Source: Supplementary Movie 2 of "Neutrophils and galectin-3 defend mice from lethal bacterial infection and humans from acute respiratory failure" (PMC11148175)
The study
The authors give mice a single low dose of bacterial lipopolysaccharide (LPS, 20 µg) into the trachea, infect them by the same route with Pseudomonas aeruginosa, and test how the earlier LPS exposure affects the lung's innate immune response.

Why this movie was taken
It is the LPS-pretreated condition; a companion movie shows a mouse given vehicle (PBS) instead. The mouse received LPS, then three days later eGFP-labelled P. aeruginosa, and the lung was filmed in the live, anaesthetised, ventilated animal about 3 h after infection by two-photon intravital microscopy. Single panel, one field of view, one two-dimensional plane. Colours are assigned: purple, the microcirculation (intravenous Texas Red dextran); red, neutrophils (intravenous Pacific Blue anti-Ly6G antibody); green, eGFP bacteria. Images were background-subtracted, filtered and smoothed. The printed clock runs from 0.0 to 113.9 s; scale bar 10 µm. About half of the file's frames are repeats.

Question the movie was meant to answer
How do neutrophils and bacteria behave in the lung of an LPS-pretreated mouse, and do the neutrophils take up bacteria?

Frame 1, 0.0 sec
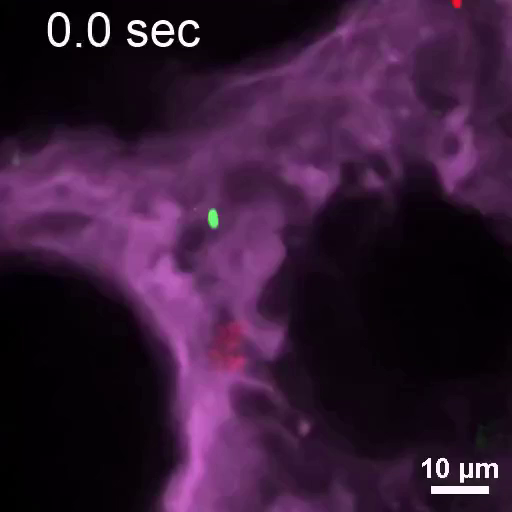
This is the gas-exchange surface of a living lung, where alveoli are separated by thin septa packed with capillaries. Plasma carrying Texas Red dextran fills the septal vessels, while the air spaces exclude it and stay dark; small dark gaps within the septum are probably blood cells or tissue that the dextran cannot enter. Lung capillaries are often narrower than a neutrophil, so even in healthy lungs neutrophils squeeze through slowly and form a resident pool, ready to crawl or leave the vessel toward microbes. LPS sensed through TLR4 can recruit and prime these cells, and the experiment asks whether exposure three days earlier leaves neutrophils that find and engulf *Pseudomonas*.

At about 3 h of infection, one Ly6G-labelled neutrophil, roughly 6 by 9 µm, sits in the septum between two alveoli, with patchy antibody label across it. A second labelled cell is only just in view at the field's edge. One compact eGFP-bright bacterium, or a tight pair, lies over the septum about 20 µm from the central neutrophil, so the two are not in contact and no uptake is evident. A single plane cannot show whether the bacterium is in a capillary, in the interstitium or on the alveolar surface, and one frame cannot show whether either cell is moving.

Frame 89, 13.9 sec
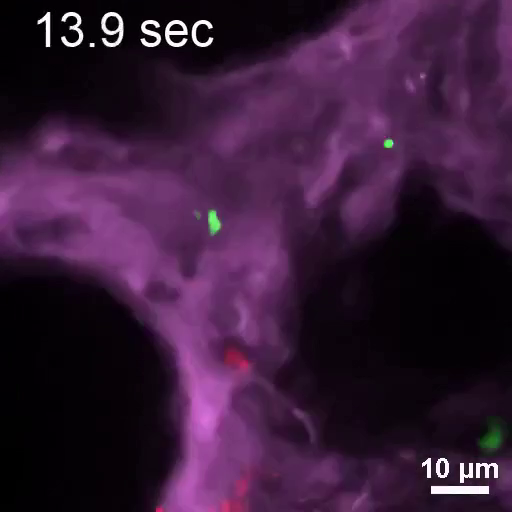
The neutrophil is beginning to creep along the septum toward a second bacterial site. Its leading end moves about 1 µm away from the main bacterium in these 14 s, little enough that a lodged cell remains possible. Its Ly6G signal alternates between bright and patchy in nearly every successive image, as breathing carries different depths of the cell through the plane, so the flicker is not shape change.

The target site is an elongated eGFP body, probably a few bacteria, about 8 µm beyond the neutrophil's lower end. It shows at 0.9 s and again near 5–6, 10–11 and 12.6 s, always in the same place, so it is probably held there while the plane moves. Dimmer Ly6G label lies beyond it.

The main bacterial signal repeatedly resolves into two bodies about 3 µm apart that stay put, perhaps attached. Dark gaps in the dextran rearrange around them, probably as blood cells pass through perfused capillaries. Another bacterium is briefly in view elsewhere in the septum, and a broader eGFP patch by the right alveolus could be clustered or phagocytosed bacteria, or autofluorescence.

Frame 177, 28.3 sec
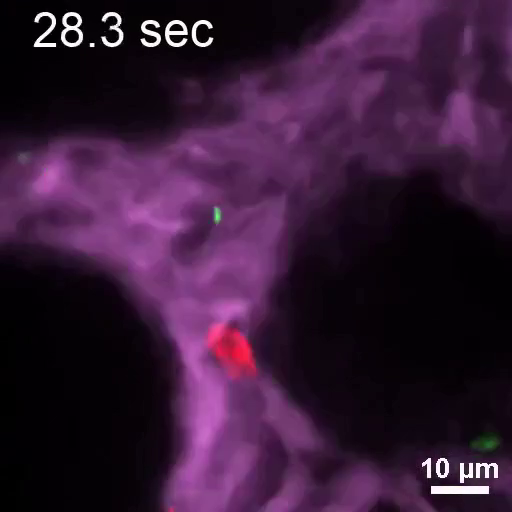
The neutrophil is advancing along the septum. Its leading end has moved about 2 µm further in 14 s, close to 7 µm/min over the movie so far, while its rear has stayed put, so the cell is lengthening toward the bacteria ahead of it. The advance appears at both of the depths that breathing alternately brings into view, and the main bacteria do not shift with it, so tissue drift does not explain it. Neutrophils crawling in inflamed mouse muscle venules average about 10 µm/min (PMC4007766), so this pace suits slow crawling.

The eGFP body ahead is bright at 15.9 and 19.8 s and recurs in about a third of the images, now roughly 6 µm from the leading end. A smaller bacterium appears beside the alveolar edge at 15.9, 17.9 and 19.8 s, a few micrometres from the neutrophil. Neither shows lasting contact.

The main pair keeps its 3 µm spacing throughout; one separate body about 6 µm away shows only at 18.5 s. The pair borders an 8 µm dextran-excluding gap that has persisted for at least 10 s, perhaps a stationary unlabelled cell or tissue.

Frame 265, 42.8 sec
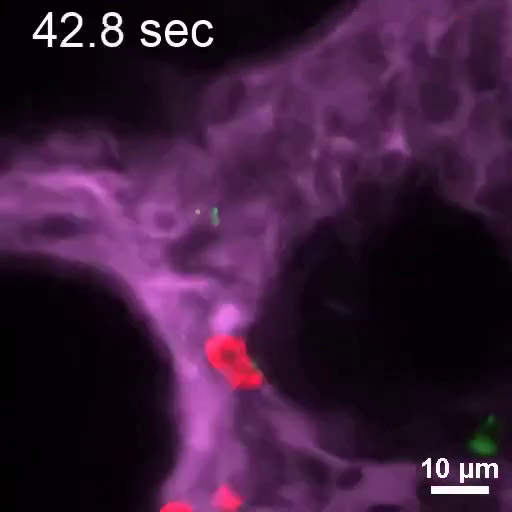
The neutrophil keeps extending and has reached its first bacterium. Its leading end has advanced about 2 µm more, bringing its edge alongside the small eGFP body facing the right alveolus. That body lies against the Ly6G label at 30.9, 32.9 and 35.2 s, is largest near 37 s, and leaves a thin sliver at 42.8 s. Recurrence at one edge suggests a bacterium bound to the cell or trapped beside it. It lies mostly outside the label, so this is apposition, not demonstrated uptake, and overlap in depth remains possible.

The larger body ahead is still at its site, seen repeatedly from 30.9 to 42.5 s. It drops out between breath-paced changes of depth, not because it leaves. The gap between it and the neutrophil's leading end has narrowed to about 5 µm, because the neutrophil moves and the bacteria do not. Whether the cell senses them or simply follows its capillary cannot be told from one path.

The main bacterium stays at its site beside the dextran-excluding gap, which changes outline but persists, favouring a stationary cell or tissue. Other Ly6G label lies below, so more neutrophils are near the plane.

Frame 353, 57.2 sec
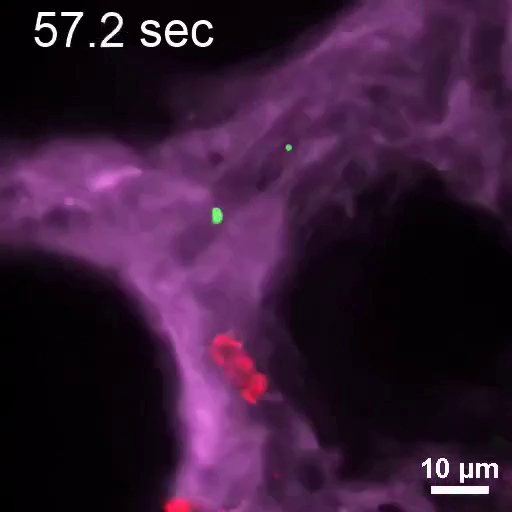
The neutrophil goes on stretching toward the larger bacterial body, more slowly now. Its leading end gains about 1 µm in this interval while its rear hardly moves, and the gap ahead is down to about 4 µm. The longer, thinner outline is therefore real elongation along the septum, not only a different optical slice. A dextran-bright pocket abuts its upper end until about 54 s, probably plasma in the capillary segment it partly blocks.

eGFP lies at its alveolar edge at 46.1, 47.4 and 48.7 s and again at 56.9 s, so the bacterium reached earlier is probably still against the cell. None of it is clearly inside the label.

The body ahead recurs throughout, from 44.1 to 56.9 s, at an unchanged site, which supports retention there. The main bacterium vanishes at 54.6 s and then returns at its site. Brief losses like this fit breathing-driven change of depth, not killing. At the lower edge of the field, the tip of a second brightly Ly6G-labelled neutrophil now shows against the wall of the left alveolus. Small bacteria elsewhere appear too briefly to track.

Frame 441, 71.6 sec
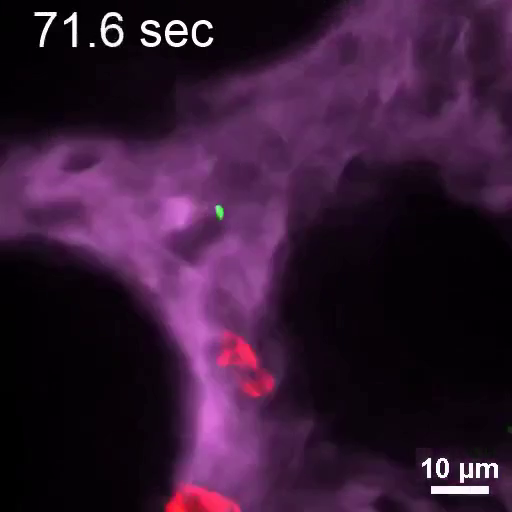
The neutrophil is closing on the larger bacterial body, now about 3 µm ahead of its leading end, and the bacterium at its flank increasingly overlaps it. eGFP recurs along the alveolar edge from 57.5 s, notably at 58.2, 61.8, 69.3 and 71.3 s, and on average nearly half of it falls within the Ly6G outline. The cell has moved alongside this bacterium, which is probably bound to it; ingestion is unproven because one plane cannot separate inside from above or below.

These bacteria, the pair by the dextran-excluding gap and the alveolar patch come and go together over fractions of a second, as expected if breathing swings two depths of one fixed scene through the plane. The second body returns 3 µm from the original bacterium, so both are probably attached.

The stretched neutrophil sometimes shows two Ly6G-rimmed lobes; it may be one cell deformed along its capillary or two touching cells. A second neutrophil is entering at the field's lower edge along the left alveolar wall, and its visible area roughly triples. Trace eGFP within its label at 66.4 s hints that it may already carry bacteria.

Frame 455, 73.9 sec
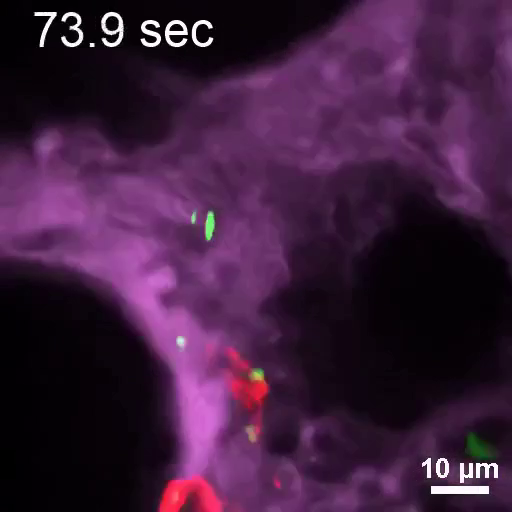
Two neutrophils are now engaged with bacteria. On the central cell, eGFP runs as a streak along the alveolar edge at 71.9 s and returns as a compact spot partly overlapping the Ly6G label at 73.9 s, as a bacterium bound or being enclosed would look. A thin Ly6G-labelled strand also reaches the larger bacterial body at its leading end at 73.9 s. Since the cell has been advancing on that site, a protrusion touching the bacteria is the better reading, although the edge of the cell entering the plane could look alike.

The second neutrophil is moving quickly into the field from below along the left alveolar wall, as a bright ring of Ly6G label. eGFP lies within its outline at 72.6 and 73.6 s, where no bacteria had been seen before the cell arrived. It has probably brought them with it, inside or on its surface.

Images between these moments lack most of the signal, because breathing moves the plane to another depth within a fraction of a second. The original pair stays at its site. A further bacterium lies over the dextran-bright septum, its compartment uncertain.

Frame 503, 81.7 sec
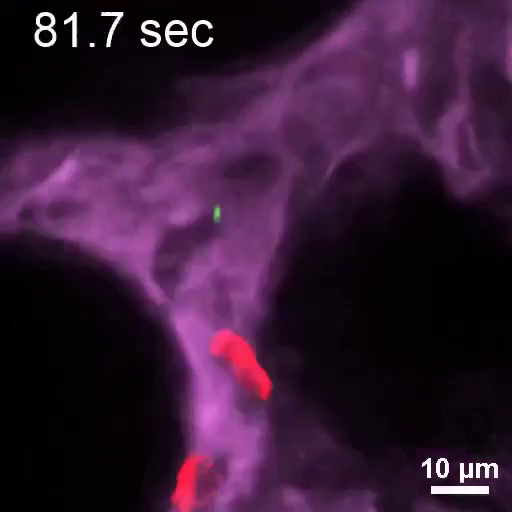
The second neutrophil finishes entering the field, carrying bacterial signal with it. Its upper edge has risen roughly 5 µm along the left alveolar wall since about 70 s, at both depths in view, and then halts near 77 s. That is faster than typical crawling, so flow may have pushed it. An eGFP streak stays within its Ly6G label in most images from 74.2 to 81.4 s. Signal that arrives with a cell and remains inside its outline makes this the strongest candidate for uptake, though bacteria stuck to its surface would travel too.

The central neutrophil pauses: its leading end gains nothing measurable in these 8 s. At 81.7 s it is one continuous Ly6G-labelled body about 16 by 4 µm, favouring a single cell stretched along its capillary over two touching cells. eGFP returns repeatedly to its alveolar edge, at 74.9, 76.8 and 78.1–81.4 s, curving along the label at 78.1 s. The larger bacterial body shows in about half the images, only about 2 µm ahead and nearly touching at 78.8 s.

The original bacterium fades at 77.9 s and returns beside its dextran-excluding gap.

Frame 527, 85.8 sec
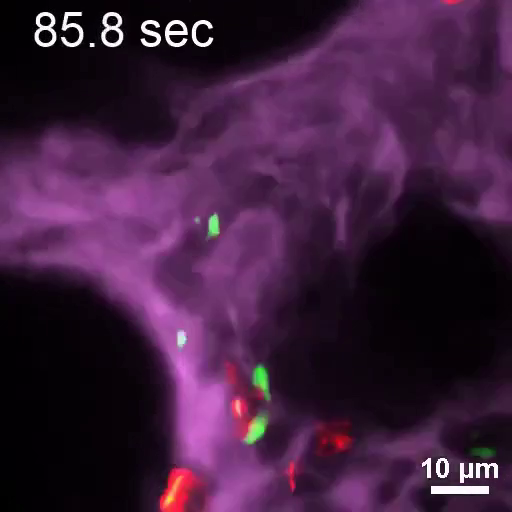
The central neutrophil has reached the larger bacterial body and now lies against two bacterial sites at once. eGFP lines its alveolar edge from 83.1 s, as it has on and off since earlier, and Ly6G label reaches the body at its leading end by 84.4 s and again at 85.8 s. Each eGFP body is about 5–6 µm long at 85.8 s, more than one *Pseudomonas* cell, so probably several bacteria. This supports binding or early engulfment, but both lie mostly outside the label, so ingestion is unproven. Large apparent jumps of the label within a second or two come from changes of depth; the real gain of the leading end is under 1 µm here.

The second neutrophil shows a closed Ly6G rim at 82.4 s, then an eGFP streak within its label, strongest at 84.4 s, keeping uptake plausible.

From 84.4 s fragments of Ly6G label appear in the capillaries along the lower wall of the right alveolus, where none had been, and at 85.8 s one has the size of a deformed cell. A third neutrophil is probably arriving. The original pair remains in place, unattended.

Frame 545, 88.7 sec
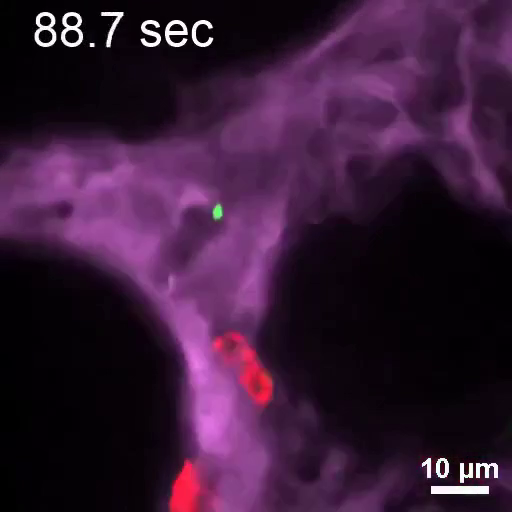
A third neutrophil is swept in and stops beside the alveolar eGFP patch. Its Ly6G label moves along the wall of the right alveolus by about 17 µm between 85.8 and 87.1 s, roughly 13 µm/s, then stays put from 87.1 s with its body against the patch and a tail of label trailing off. That is about two orders of magnitude faster than crawling, so capillary flow probably carried it and it then adhered or lodged. The patch was there before it came, so the neutrophil did not bring it; whether the bacteria helped stop it is a guess.

The central neutrophil stays against its bacteria. Both eGFP sites border its label at 86.4, 87.1 and 87.7 s and are missing in alternate images, too fast for engulfment or killing and as expected from breathing. At 88.7 s two Ly6G-rimmed lobes about 15 µm long contain no eGFP, so nothing ingested is evident in that slice, and two touching cells remain possible.

The second neutrophil carries eGFP within its label at 85.8 and 87.7 s, with an empty interior between. The original bacterium remains beside its gap.

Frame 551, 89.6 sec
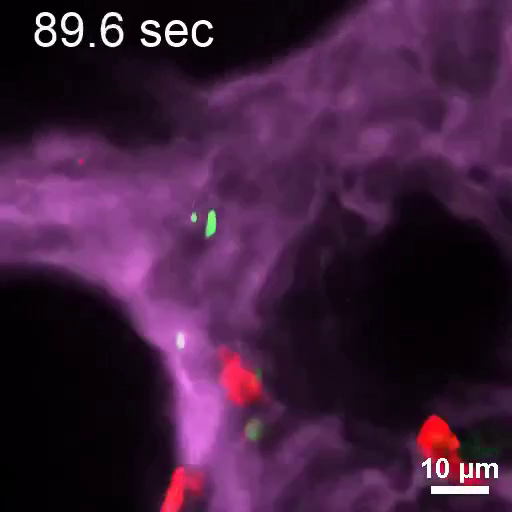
Three neutrophils now sit beside or over bacteria at separate sites in this septum, but uptake is still not shown. At about 89.0 s eGFP lines the central neutrophil's alveolar edge and abuts its leading tip as a bright body. By 89.6 s only a dim, roughly 3 µm spot remains, a few micrometres below the cell, with a trace of Ly6G label at its margin. That trace could be a thin process around bacteria or overlap in depth. The change within half a second is another shift of plane, not loss of bacteria.

The two apparent lobes read as one body again within 0.2 s, favouring a single stretched cell. It and the original bacterium both shift by about 1–2 µm in the same general direction, so this brief movement belongs to the tissue, unlike the cell's slow advance over the previous minute.

The second neutrophil's eGFP signal peaks at 89.4 s and is nearly gone by 89.6 s. The third neutrophil holds its new place against the alveolar eGFP patch, making neutrophil-associated bacteria more plausible there, though autofluorescence remains possible.

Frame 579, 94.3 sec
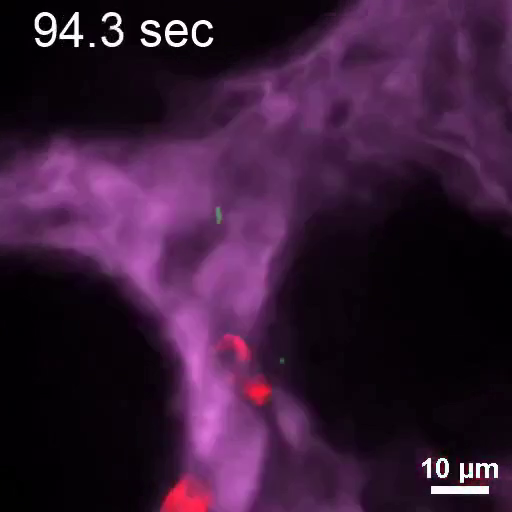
The central neutrophil is probably holding a bacterial clump at its lower end, the best case so far for binding or early engulfment. eGFP returns there at 91.3, 92.7 and 93.2 s as a body about 4–7 µm long, too large for one *Pseudomonas*, and Ly6G label reaches it. At 92.7 s a trace of label also lies on its far side, as a phagocytic cup might, though the body stays mostly outside the label. A separate spot of about 1.5 µm overlaps the neutrophil's upper margin at 92.0 s only, so it could be bound, ingested or merely at another depth.

By 94.3 s the clump, the third neutrophil and the bacterium by the left alveolus are all out of view and the septal pattern differs, indicating a new depth rather than clearance. There the label splits into a hollow arc and a compact lobe, so two touching cells remain possible. The lower neutrophil again carries mixed signal within its label, clearest at 93.2 s, keeping uptake plausible. The original bacterium dims in place.

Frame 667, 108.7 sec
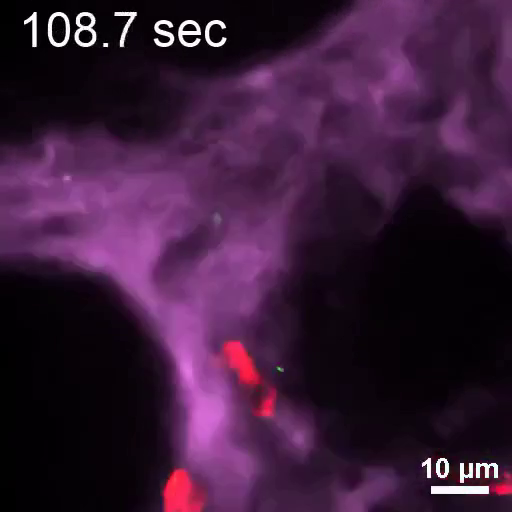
The central neutrophil's advance has closed the gap, and its leading end now meets the bacterial body in most images that show it. The label's tip has gained about 1 µm more, and the bacteria have not moved, so the cell came to them. eGFP bodies lie at its alveolar edge, its opposite flank and its tip at 96.6 and 101.5 s, mostly outside the label; an eGFP streak crosses its label at 100.8 s, and at 106.4 s the bodies at the edge and tip partly overlap it. On average about a fifth of the tip body now falls within the Ly6G outline, as binding and early engulfment would produce, though overlap in depth could contribute.

At 99.2, 103.8 and 108.7 s most of this signal is missing, while the original bacterium dims in place. Such reversals point to breathing-driven depth, not killing. The label is continuous at 99.2 s, again favouring one stretched cell.

The second neutrophil carries an eGFP streak within its label at 106.4 s, so it too may contain bacteria. The original bacterium remains beside its dextran-excluding gap, with no neutrophil approaching it.

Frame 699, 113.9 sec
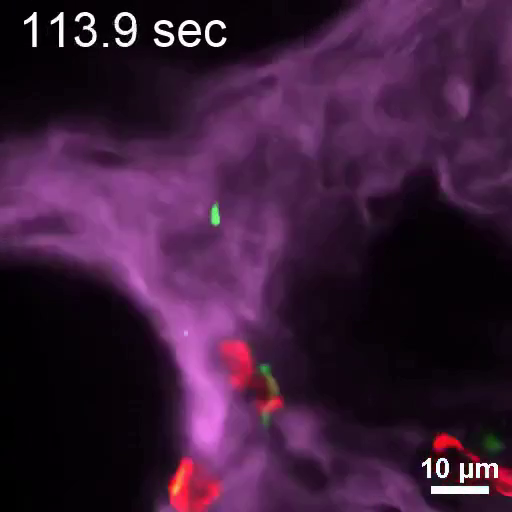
The central neutrophil ends the movie pressed against the bacteria it has been approaching, and probably starting to engulf them. About a third of the eGFP body at its tip now lies within the Ly6G outline, the highest share so far. eGFP overlaps the label at the alveolar edge at 109.6 s and at the lower end at 112.3 and 112.9 s; at 113.9 s a curved streak follows its lower part. At 110.3 s clumps lie mostly outside the label and at 111.4 s nearly all are missing, so depth still alternates. A single plane cannot separate ingested bacteria from those on the surface.

The second neutrophil again carries eGFP within its label, clearest at 110.3 and 113.9 s, and the third still adjoins the alveolar patch. The original pair stays put, with no neutrophil approaching.

Over 114 s the central cell's leading end has advanced about 9 µm, near 5 µm/min, and its centre about 5–6 µm, onto bacteria that stayed in place. That is slow intravascular-type crawling with stretching, not passive lodging. Whether LPS pretreatment causes it needs a matched PBS movie.

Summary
In this lung, a neutrophil creeps along a thin alveolar septum onto bacteria that stay in place. At the start one Ly6G-labelled cell sits about 8 µm from an elongated eGFP body, visible from 0.9 s, and about 20 µm from the main bacterial pair. Over 114 s its leading end advances about 9 µm toward that body, faster in the first 35 s than later, while its centre moves 5–6 µm and its rear about 2 µm, so the cell stretches to about 16 by 4 µm. It reaches a small bacterium at its alveolar edge by 30.9 s and the larger body from about 84 s, meeting it in most images after 95 s. A second neutrophil enters from below between about 40 and 77 s with eGFP inside its outline from 66–73 s onward. A third is swept in along the alveolar wall at about 13 µm/s and stops beside an eGFP patch at 87.1 s. The original pair stays beside a dextran-excluding gap, unattended. Signals that vanish and return in alternate images fit breathing moving two depths through the plane.

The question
The movie answers the behavioural part well. The gap between the central neutrophil and the bacterial body shrinks from about 8 to 5 µm by 40 s, 3 µm by 65 s and zero by 95–100 s, because the cell moves. The advance appears at both depths and fixed bacteria do not share it, so tissue drift is unlikely; some slow change of depth cannot be excluded. At 4–5 µm/min it is slower than crawling in inflamed muscle venules, about 10 µm/min (PMC4007766). In other work, neutrophils held in lung capillaries moved to *E. coli* stuck on endothelium and seemed to bind or ingest them (PMC8089477). Sustained contact is clear. Uptake has probably begun: the share of the tip body within the Ly6G outline rises from zero to about a third, and the second neutrophil keeps eGFP within its outline. Complete engulfment is not seen, and one plane cannot separate ingested from surface-bound bacteria. The PBS movie lasts only about 21 s at a wider field, so it cannot show whether LPS caused this behaviour.

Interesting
First, the neutrophil heads straight for the nearest bacterial body while ignoring the pair 20 µm away. It may sense a local signal, or its capillary may simply lead there. I am confident of the approach, not of the cause. Comparing many cells' headings with capillary direction, and blocking chemoattractant receptors, would separate these.

Second, the third neutrophil stops within a few micrometres of an eGFP patch that was there before it. Bacteria, activated endothelium or a narrow segment could have stopped it. The arrest is clear; one case cannot show a link. Mapping arrests against bacterial sites would test it.

Third, the antibody and dextran were given into blood but the bacteria entered by the airway, so contact might mean that one partner has crossed the barrier. The recurrence of contact is certain, the compartment is not. Endothelial and epithelial labels with fast z-stacks would show it, and would also settle whether the eGFP in the second neutrophil is internal.

